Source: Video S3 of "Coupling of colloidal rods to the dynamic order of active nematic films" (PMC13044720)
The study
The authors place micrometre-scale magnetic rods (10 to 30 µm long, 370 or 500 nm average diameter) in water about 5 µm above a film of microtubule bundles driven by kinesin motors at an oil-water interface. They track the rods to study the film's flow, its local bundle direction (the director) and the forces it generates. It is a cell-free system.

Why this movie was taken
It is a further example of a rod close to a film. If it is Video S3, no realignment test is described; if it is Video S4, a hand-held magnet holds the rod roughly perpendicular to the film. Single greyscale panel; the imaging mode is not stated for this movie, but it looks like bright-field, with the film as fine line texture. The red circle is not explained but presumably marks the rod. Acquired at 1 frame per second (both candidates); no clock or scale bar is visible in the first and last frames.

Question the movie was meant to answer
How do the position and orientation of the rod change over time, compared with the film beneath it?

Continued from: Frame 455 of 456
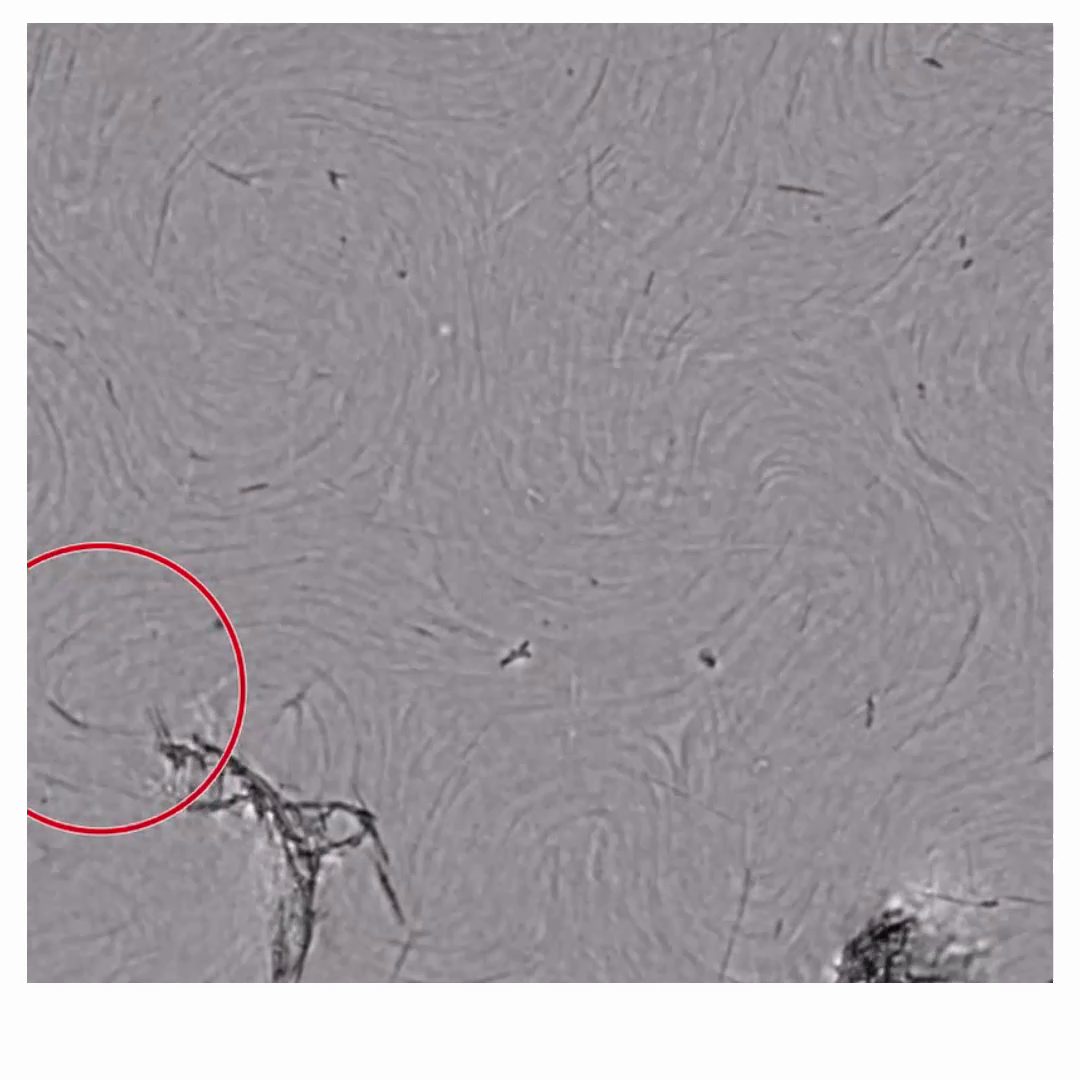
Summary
Kinesins in films like this burn ATP to slide microtubule bundles past one another. The bundles extend and buckle, so the film keeps generating swirls and stretching flows. Here the film stayed in motion for about 6 minutes (456 frames, roughly a fifth of which only repeat the one before, at one new image per second) and carried a motorless rod along a path of some 35 rod lengths, often obliquely to its axis.

The rod's turning fell into three phases. Until about 2.2 min it turned counterclockwise by roughly 190°, including about 95° in a swirl lasting some 45 s (frames 105–162). It then stalled and turned clockwise by about 90°, mainly from 3.0 to 3.8 min. From about 3.9 min it turned counterclockwise again by roughly 195°, unevenly, with its fastest sustained turn (70° in about 15 s) at the end, beside a bundle arch.

Throughout, the rod stayed close to the local bundle direction. Vorticity fits some turns (frames 105–162 and 389–435), but around other turns the film hardly rotated (frames 296–307 and 327–364), which points to strain and to the director. Dark rods elsewhere turned in different senses, which argues against uniform magnetic steering if they are magnetic.

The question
The movie answers this fairly well. The rod lies oblique in frames 1 and 181, tilts the opposite way by 296, is shallow again by 384, and nears the edge of the field by 455. Bundles within about one and a half rod lengths lie typically 6–7° from the rod's axis where their order is readable, against about 50° for bundles several rod lengths away, so the rod follows the director locally. It departs by about 10–20° for several seconds at a time (near frames 130, 220, 305, 360 and 410), and around frames 220 and 410 the bundles lead and the rod follows. In the tight curvature around frames 140–170 and after 445 no single director can be read.

Parallel lines alone do not show that bundles align the rod, since bundles in such films extend along their own direction (PMC10321743), so extension and the director favour the same angle. Two of the paper's other movies show rods starting across the bundles and turning to lie closer along them, which supports real alignment. In this movie no realignment test is recognisable, and the rod's height is not measured.

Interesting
1. The rod and nearby bodies sometimes turned oppositely (frames 192–205 and 296–307). Strain may orient slender bodies while vorticity spins stubby ones. I am moderately confident. Measuring the velocity field with tracers and comparing predicted turning for rods of different lengths would test this.

2. The fastest turn accompanied passage around the head of a bundle arch (frames 436–455), while the wider film turned little. A +1/2 defect could act as a turning site, through its tight director curvature or its vorticity. Confidence is low to moderate, as this is one event and no core is resolved. Fluorescent microtubules and many rod–defect encounters, at several rod heights, would separate these causes.

3. The dense branched mass bent, folded and extended thin strands, one of which separated from it (frames 207–294). It could be a bundle aggregate that adds drag and exchanges material with the film. Confidence is low, because its composition and depth are unknown. Labelled tubulin and kinesin, confocal stacks and flow maps around it, with ATP depleted as a control, would test this.

